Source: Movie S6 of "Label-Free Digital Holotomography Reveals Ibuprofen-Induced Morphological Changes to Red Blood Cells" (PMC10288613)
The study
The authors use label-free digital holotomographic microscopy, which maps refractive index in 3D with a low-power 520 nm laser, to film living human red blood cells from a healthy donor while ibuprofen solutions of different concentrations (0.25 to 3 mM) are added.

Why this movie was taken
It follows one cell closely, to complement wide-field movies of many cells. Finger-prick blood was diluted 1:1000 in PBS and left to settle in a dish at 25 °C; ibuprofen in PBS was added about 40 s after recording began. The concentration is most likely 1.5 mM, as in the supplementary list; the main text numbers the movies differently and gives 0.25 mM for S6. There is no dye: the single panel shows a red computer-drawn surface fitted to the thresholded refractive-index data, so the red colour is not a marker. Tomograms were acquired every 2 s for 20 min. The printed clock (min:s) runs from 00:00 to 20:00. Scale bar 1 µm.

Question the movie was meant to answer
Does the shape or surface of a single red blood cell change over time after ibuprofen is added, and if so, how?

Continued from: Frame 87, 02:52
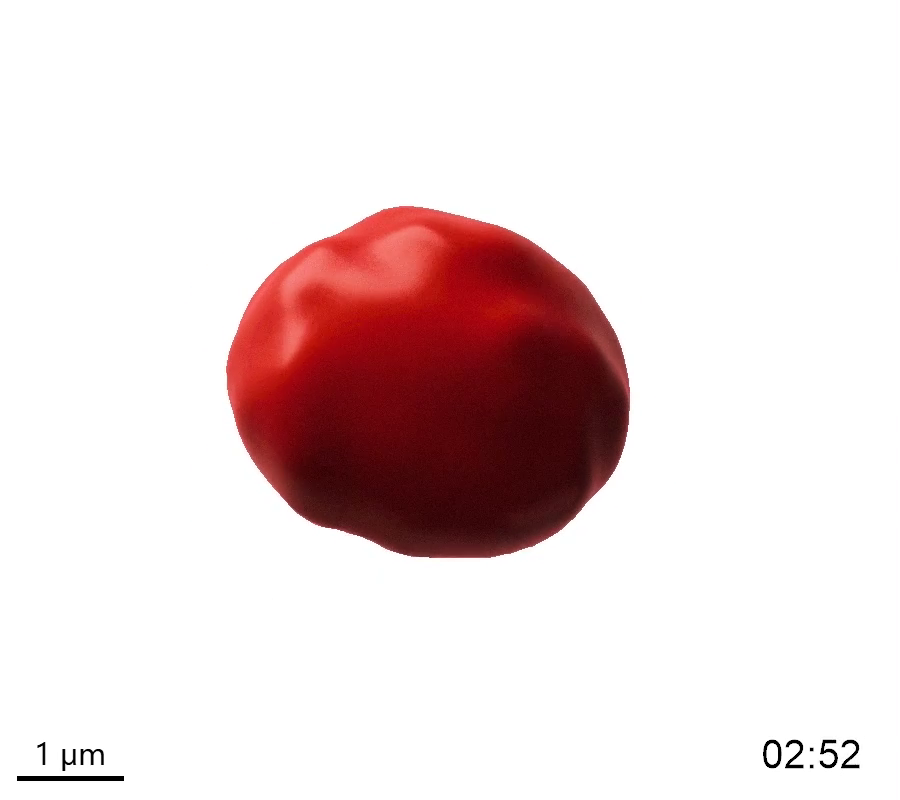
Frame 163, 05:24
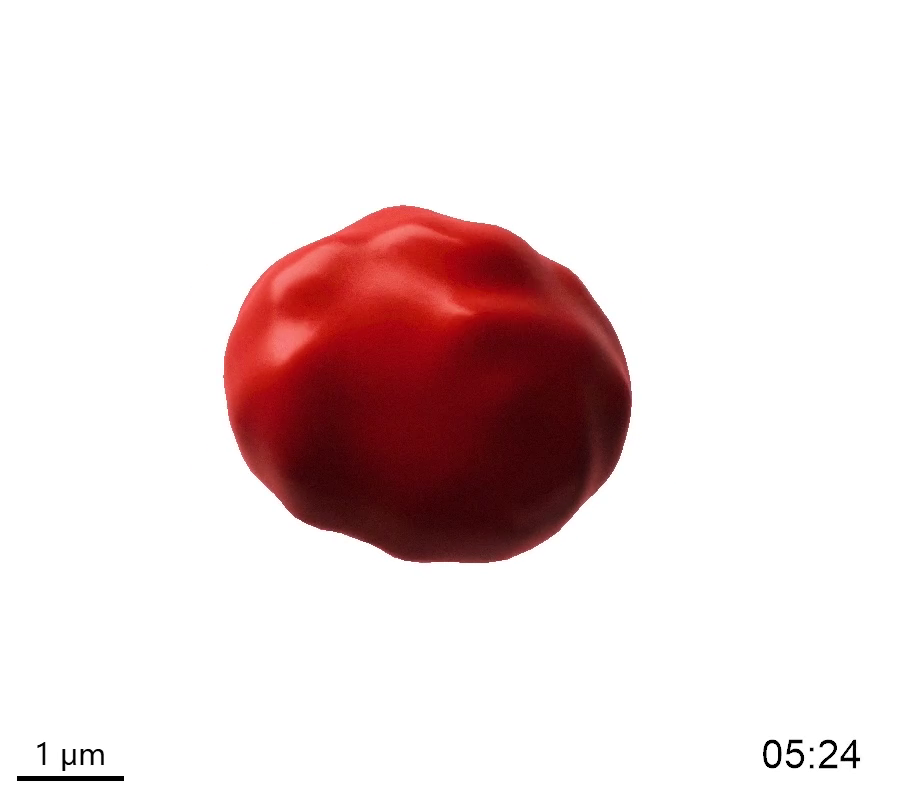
The spheroidal echinocyte slowly gains relief and has stopped getting rounder, without yet regaining a dimple. Its breadth stays near 3.3 µm while its length creeps up by 1 to 2%, so the membrane is changing fine relief more than overall form. Until about 03:44 the face ridge only varies slightly. By 04:32 a distinct hollow separates the shoulder from this ridge, bordered by a curved fold that persists through 05:24, while the nearby margin becomes scalloped and a second pit deepens among the shoulder bumps.

Overall shape had plateaued, but the membrane had not settled. Two readings are open. Excess outer-leaflet area may be packing into more, closer-set bumps, through slow ibuprofen uptake, lipid rearrangement or skeletal yielding. Or the cell may be easing back slightly from its roundest, smoothest state as drug spreads through the dish or moves to the inner leaflet, so that bumps too low or fine to resolve become visible. The accompanying lengthening fits the second better. Over minutes, albumin-free PBS or dish contact could contribute. The nearly stable outline makes rolling alone an unlikely explanation.

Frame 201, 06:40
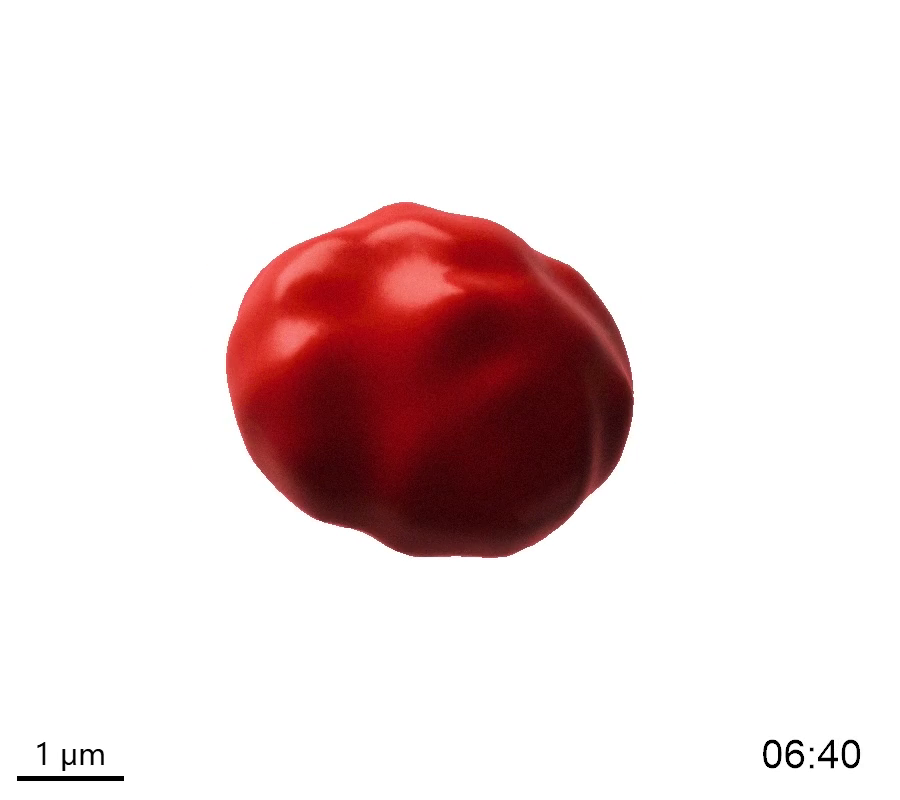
The spheroidal echinocyte keeps gaining distinct bumps, and bending now spreads into the part of its face that had been smooth. Until about 06:00 the curved fold beside the shoulder only fluctuates. By 06:16 it has gathered into a rounded bump, and by 06:28 a distinct hollow lies beyond it, bordered by an oblique ridge, with both still present at 06:40. The marginal notch farther along deepens and relaxes without a trend, so it is probably fluctuation.

Length and breadth stay near 3.8 and 3.3 µm and the marginal bumps barely move, so rolling or gross volume change explains this poorly. Spectrin elasticity probably sets the size and spacing of the new relief. Whether this is progress or partial relaxation is not settled by bump number alone: in the standard series the most advanced form is a sphere with only small projections, and the step before it is an ovoid or spherical body with numerous distinct spicules (PMC6474605). A nearly smooth, round cell growing clearer bumps could therefore be stepping back. Continued ibuprofen uptake, lipid or skeletal relaxation, and the albumin-free buffer all remain possible drivers.

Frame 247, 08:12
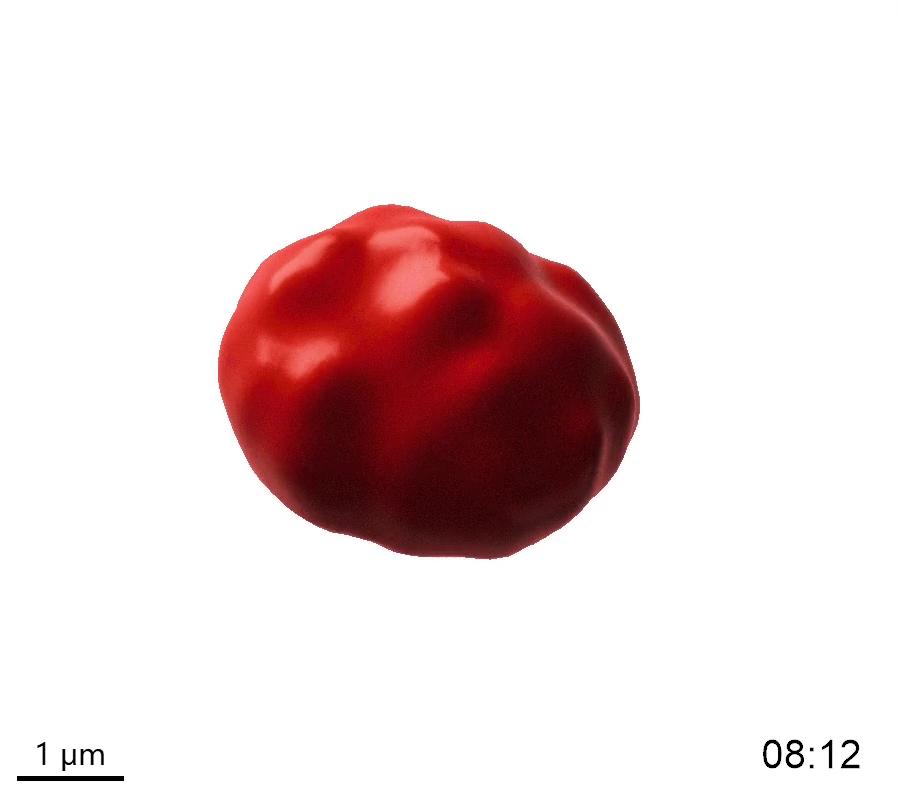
The spheroidal echinocyte sharpens the relief it already had while its outline becomes slightly longer. The broad hollow beyond the shoulder narrows into a well-defined pit, clear by about 07:28 and still present at 08:12. The oblique ridge bordering it stands out more, and the hollow among the shoulder bumps widens. The upper margin becomes more scalloped, while the notch on the opposite margin shallows late on. A faint swelling appears on the far flank from about 07:56, too recent to count as a new bump.

The ridge seen at 06:28 has therefore lasted, which supports stable membrane folding over passing fluctuation. The spectrin network may be slowly yielding and letting the bilayer bend more tightly, or outer-leaflet excess may be changing.

Length rises from about 3.8 to 3.9 µm at constant breadth, and projected area by about 3%. The cell is thus becoming less round as it gains relief, which suits a small step back from its most rounded state better than further rounding. In the study's wide-field recordings, many flat-lying cells also widen again after their smallest size, so a roll of this one cell is not needed to explain it. No dimple returns.

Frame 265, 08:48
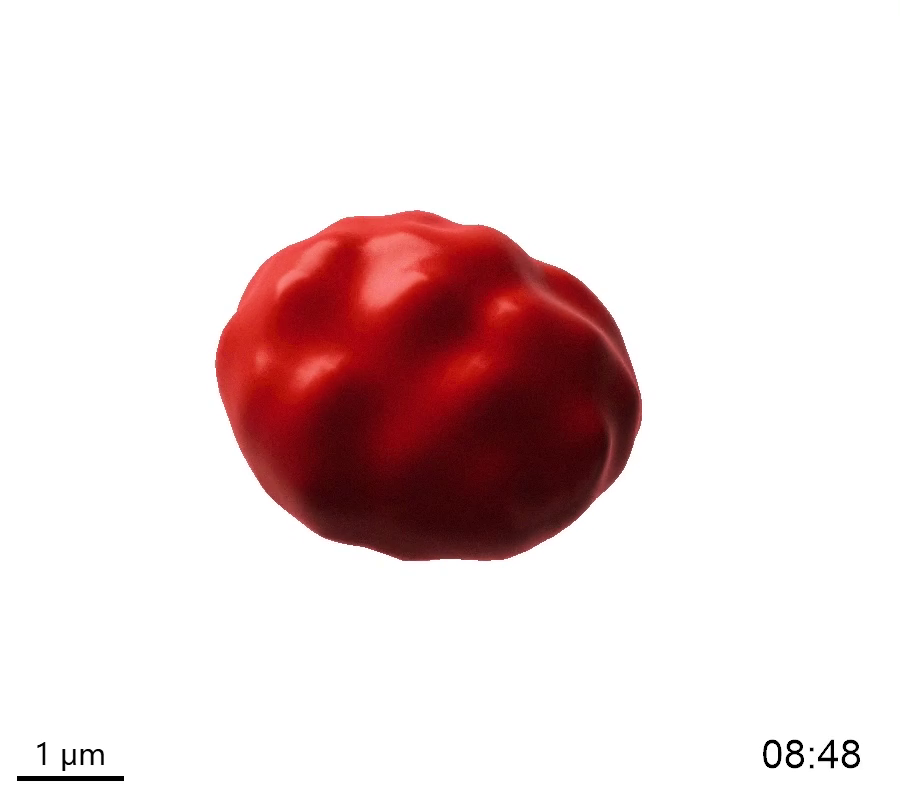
The spheroidal echinocyte is adding smaller, closer-set bumps beside the pit instead of simply deepening it. A small bump rises on the pit's far side, faint at 08:16, distinct by 08:32 and still present at 08:48. The neighbouring oblique ridge gains a sharper crest, while the pit stretches into a trough between this relief and the shoulder. On the upper margin, the single broad crest flattens from about 08:36 and is divided into finer scallops by 08:48, too recently to call lasting. A notch on the shoulder-side margin also becomes clear from about 08:32.

Breadth stays near 3.3 µm while length continues its slow rise to about 4.0 µm, so membrane is being refolded within an envelope that is gently lengthening. Finer bumps mean tighter bending, which a slowly yielding spectrin network or growing outer-leaflet excess would allow; the lengthening instead fits a cell easing away from its roundest form. Both could act together. A slight roll could shift existing relief but would not easily raise the new bump among features that barely move. The far-flank swelling persists and now stands out at the margin, making it more credible as real relief.

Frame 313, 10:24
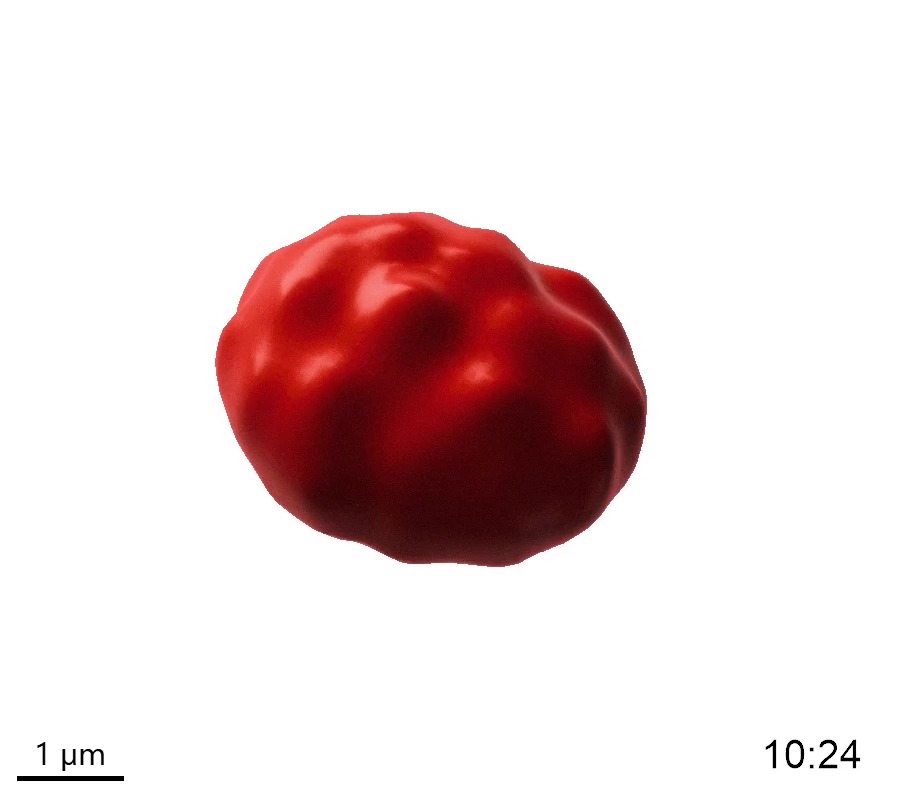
The spheroidal echinocyte continues to divide its coarse relief into smaller bumps, most clearly on the broad crest between the pit and the scalloped margin. A groove crosses this crest by 09:04 and separates a rounded bump from smaller relief nearer the margin by 09:20 to 09:36. The division then persists with little further change, so the finer scalloping first seen at 08:48 was not just a passing fluctuation. The notch between the scalloped margin and the far flank also deepens and remains.

Not all change is gradual. The bulge at the far-flank margin, steady for about two minutes, moves roughly 13 degrees around the outline between 10:20 and 10:24, while other marginal bumps hold their places. A fold probably snapped from one stable position to another, although an adjacent fold rising as this one sank would look the same. The small bump beyond the pit, distinct until 10:16, is lower at 10:24.

Splitting one crest in place means the membrane folds at a shorter wavelength, with spectrin elasticity probably limiting how fine the bumps become. Over the same interval projected area grows by about 3% and length reaches about 4.1 µm, so relief and de-rounding still advance together; swelling cannot be judged without depth.

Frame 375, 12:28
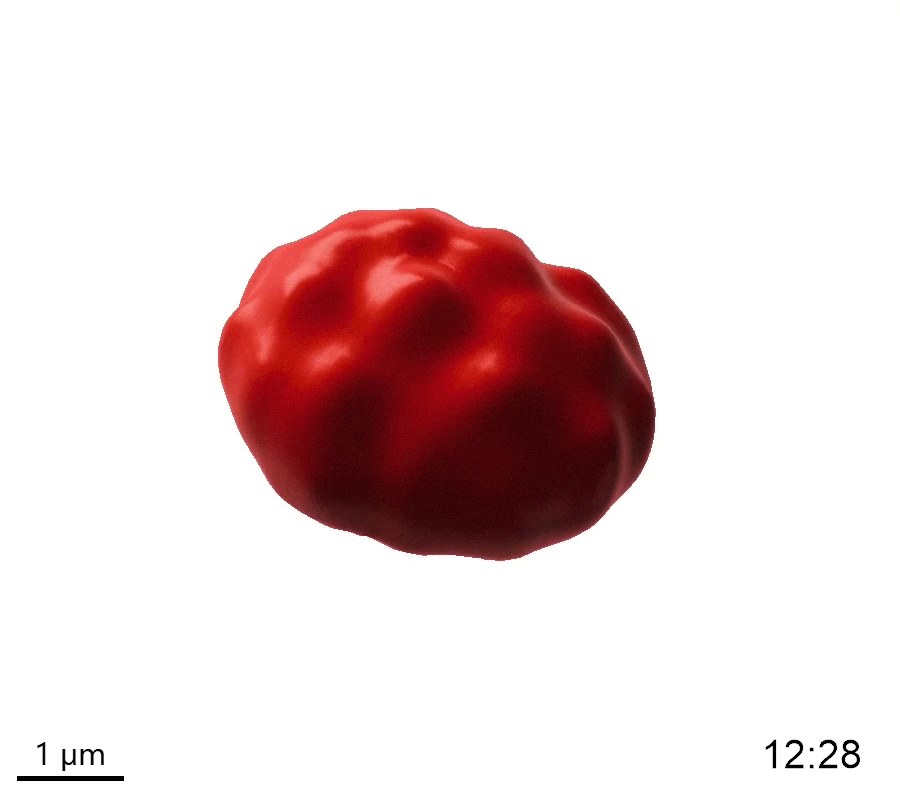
The spheroidal echinocyte largely holds its bump pattern over these two minutes, so remodelling of its membrane has slowed. The pit, the oblique ridge, the rounded bump split from the broad crest and the scalloped margin all stay in place, and the far-flank bulge keeps the position it took at 10:24. The small bump beyond the pit becomes a little clearer from 10:44 and softens again by 12:28, so it is a fluctuating fold, neither lost for good nor steadily growing.

Bumps that keep their neighbours this long suggest that outward bending is nearly balanced by spectrin elasticity, with the skeleton and its anchors probably pinning the pattern. The early plateau was followed by more relief, so this need not be an end state, and it says little about whether ibuprofen uptake has stopped.

Length reaches about 4.1 µm by 11:24 and then stops rising, at an unchanged 3.3 µm breadth, as overall relief levels off. The cell has thus regained about a third of the length it lost after the addition. That the two stop together suggests one slow process behind both, such as partial relaxation toward a less rounded echinocyte; modest swelling or spreading remains possible, and depth is needed to decide. No dimple returns.

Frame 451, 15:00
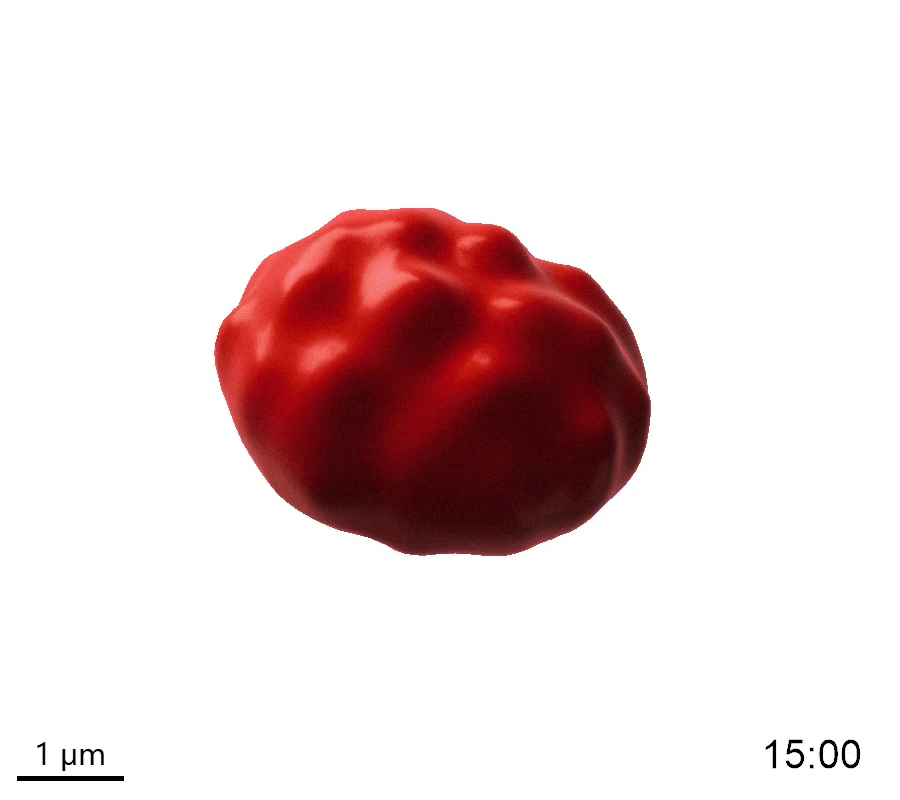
The spheroidal echinocyte stays in its slow phase, with one local change that lasts: the membrane on the far side of the pit folds outward again. The small bump there returns by 12:56, joins a crest running toward the far flank by about 13:20, and is still present at 15:00. Having come and gone before, this fold has now lasted two minutes, so it looks more like stable relief than a passing fluctuation. A small bump near the scalloped margin sharpens and softens without a trend.

The pit, oblique ridge and shoulder bumps barely move, which makes rolling a poor explanation. Probably a little excess outer-leaflet area has gathered at a place where the spectrin network or its anchors already favour bending; slow skeletal relaxation or continued ibuprofen uptake could stabilise it.

Length and breadth hold near 4.1 and 3.3 µm, so the earlier slow lengthening has stopped and continuous swelling looks less likely. Fourteen minutes after crenation began, the dimple has not returned. In another single-cell recording from this study, probably at the lowest dose, a crenated cell regained a disc form within about eight minutes of crenating, so this cell's lack of recovery is now informative and points to a stronger, sustained drive.

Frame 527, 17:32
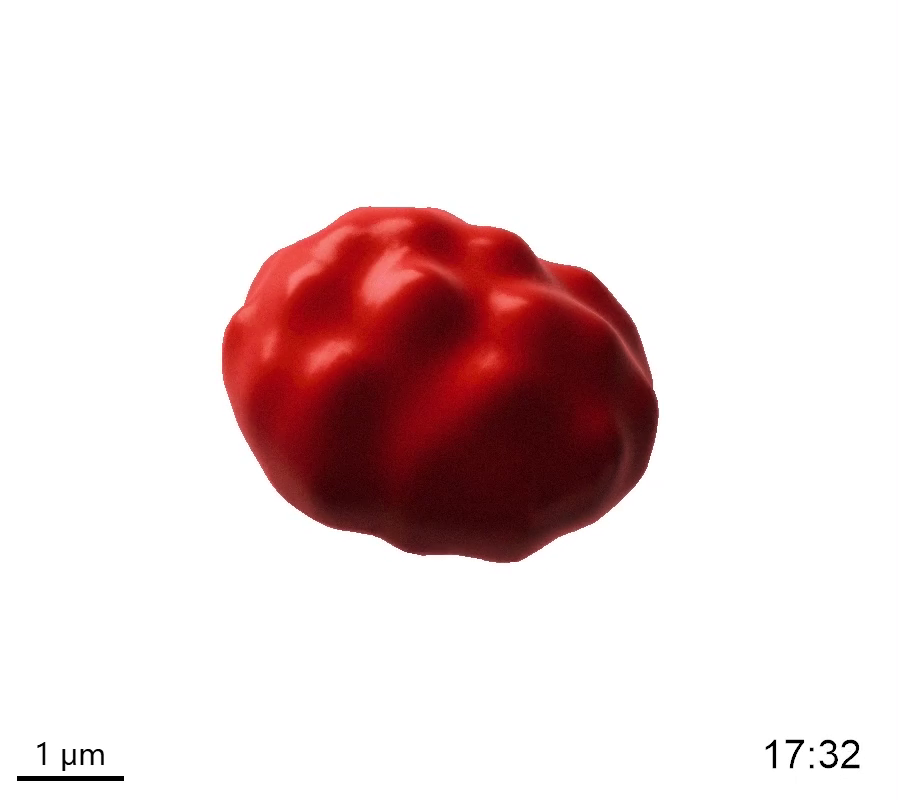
The spheroidal echinocyte keeps almost the same bump pattern for another two and a half minutes, so its membrane is close to a mechanical steady state. The pit, oblique ridge, shoulder bumps and the fold beyond the pit keep their neighbours. That fold has now lasted more than four minutes, which strengthens its reading as stable relief. The whole cell drifts by less than 0.1 µm, and length and breadth hold near 4.1 and 3.3 µm, giving no sign of swelling.

The main change is a blunt corner on the margin opposite the scalloped crest. It appears by 15:28, softens somewhat around 17:04 and is clear again at 17:32. Local outward bending could produce it, although this edge may be less reliably reconstructed. A small step on the far flank is clearest only from 17:04, too recent to call lasting.

Small fluctuations around fixed bumps fit spectrin elasticity and membrane anchors balancing a sustained outer-leaflet excess. A continuing bath effect would look the same.

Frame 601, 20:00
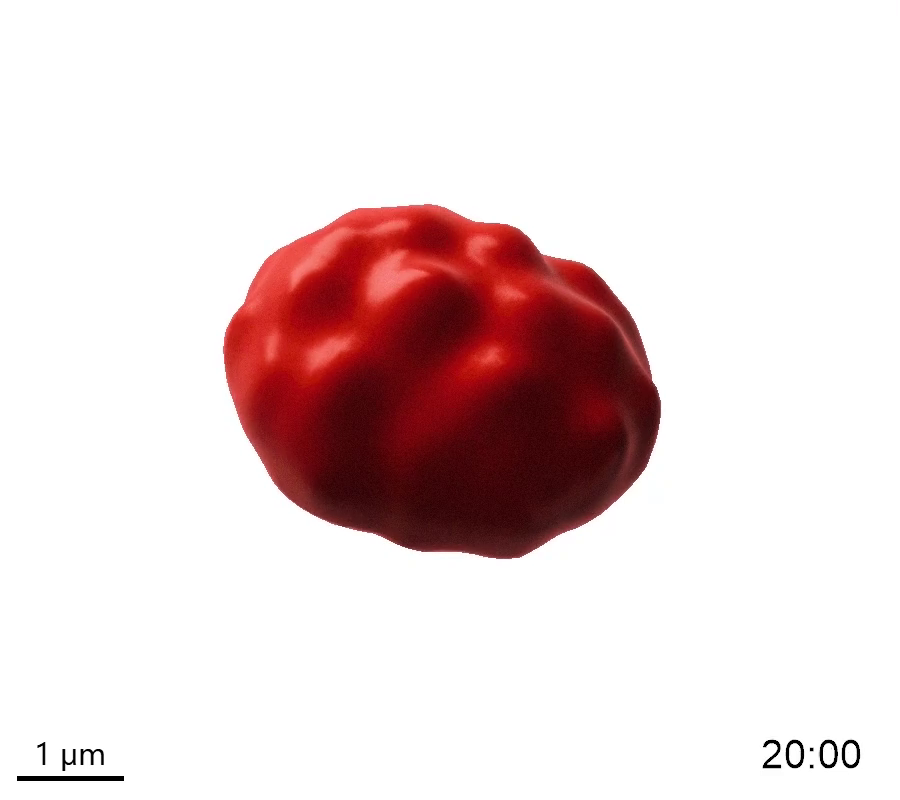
The spheroidal echinocyte ends the recording in its near-steady state, with bump heights fluctuating around a largely fixed pattern. The pit, oblique ridge and shoulder bumps stay in place, and length and breadth remain near 4.1 and 3.3 µm. The fold beyond the pit rises and falls and is low again at 20:00, as the small bump nearer the scalloped margin sharpens. Its position is therefore more stable than its height, so my "stable relief" was too strong. The far-flank step persists and is clearest from 19:36, and the blunt corner remains, so both now look more credible as lasting folds.

Neighbouring bumps probably trade small amounts of membrane while spectrin and its anchors hold the pattern. This cell crenated and rounded within seconds of the expected addition, then over about ten minutes became less round and more distinctly bumpy before settling, with no dimple recovery, visible vesiculation or lysis. Sustained outer-leaflet expansion by ibuprofen, partly relaxed after its first peak, explains this best. A cell in the study's other single-cell recording, probably at the lowest dose, crenated after the same kind of addition but returned to a disc, so handling alone is unlikely to keep this cell crenated. Without a buffer-only control or washout, this movie cannot prove the cause of the first crenation or test reversibility at this dose.

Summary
A red blood cell balances bilayer bending, spectrin-actin elasticity and cell volume; its spare membrane area allows a biconcave shape. This cell stayed a smooth discocyte through 00:36 and shifted as a whole at 00:40, when ibuprofen was due. By 00:44 it had flattened and spread slightly, its rim had crenated and its dimple was nearly gone. By 00:52 it was a knobbly, spheroidal echinocyte, about a fifth shorter than at rest.

It was roundest and smoothest at about 01:12. From about 03:44 to 11:00 it became slowly longer and less round, regaining about a third of the lost length, while distinct, closer-set bumps appeared around a lasting pit and ridge. One marginal bulge changed position within 4 s, at 10:24. The pattern then largely held to 20:00, with some bump heights still fluctuating, and no dimple returned.

The likely mechanism, inferred from shape and other work, is anionic ibuprofen entering mainly the outer leaflet and expanding it relative to the inner one. The membrane then bends outward, while spectrin probably limits how sharply it does so.

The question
Yes: this cell changed from a smooth discocyte to a persistent, spheroidal echinocyte with blunt bumps. The movie answers clearly whether and how shape changed, but only partly whether ibuprofen caused it. Frames at 00:00 and 00:36 give the baseline, 00:44 to 00:52 show the rapid conversion, 01:16 the roundest state, 08:48 finer crenation, and 20:00 shows that it lasted.

The timing fits a drug effect and argues against slow ageing in the dish as the trigger. In another single-cell recording from the study, probably at the lowest dose, a cell crenated on addition but regained a disc form by about 9 min. That makes handling or PBS alone an unlikely reason for the lasting crenation here. Without a buffer-only addition, an osmotic or pH contribution to the first change cannot be excluded. One cell cannot establish a dose response, and washout was not tested. Vesicles or spicules below the surface's resolution could have been missed. Lengths from the printed bar are best used as ratios, because wide-field cells in this study span about 7 to 9 µm.

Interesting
First, the response overshot: the cell rounded within about 30 s, then became partly less round over ten minutes. In the standard series a sphere with small projections is more advanced than an ovoid with distinct spicules (PMC6474605), so the late bumps may mark a partial step back. Dilution of unmixed drug, drug movement to the inner leaflet or skeletal yielding could each cause this. Many cells in the study's wide-field recordings, including the one at 3 mM, also widened a little after their smallest size. I am confident of the timing, not the cause. Measured drug uptake, premixed addition and washout would help.

Second, bumps kept their neighbours while some heights fluctuated, as between 12:28 and 20:00, yet one bulge jumped abruptly at 10:24. Spectrin and its anchors may pin preferred folding sites, with snaps between them; existing curvature could do the same. My confidence is moderate for the pattern and low for the mechanism. Labelling band 3 or spectrin, and repeating addition and washout on one cell, would show whether the sites recur.

Third, length rose by about a tenth between 01:16 and 11:24 while breadth held, then stopped as relief levelled off. Partial relaxation explains both together; swelling or spreading could add to it. I am sure of the lengthening, but not of its cause. The full tomograms could test it by measuring volume, area and total haemoglobin, checked across several thresholds.

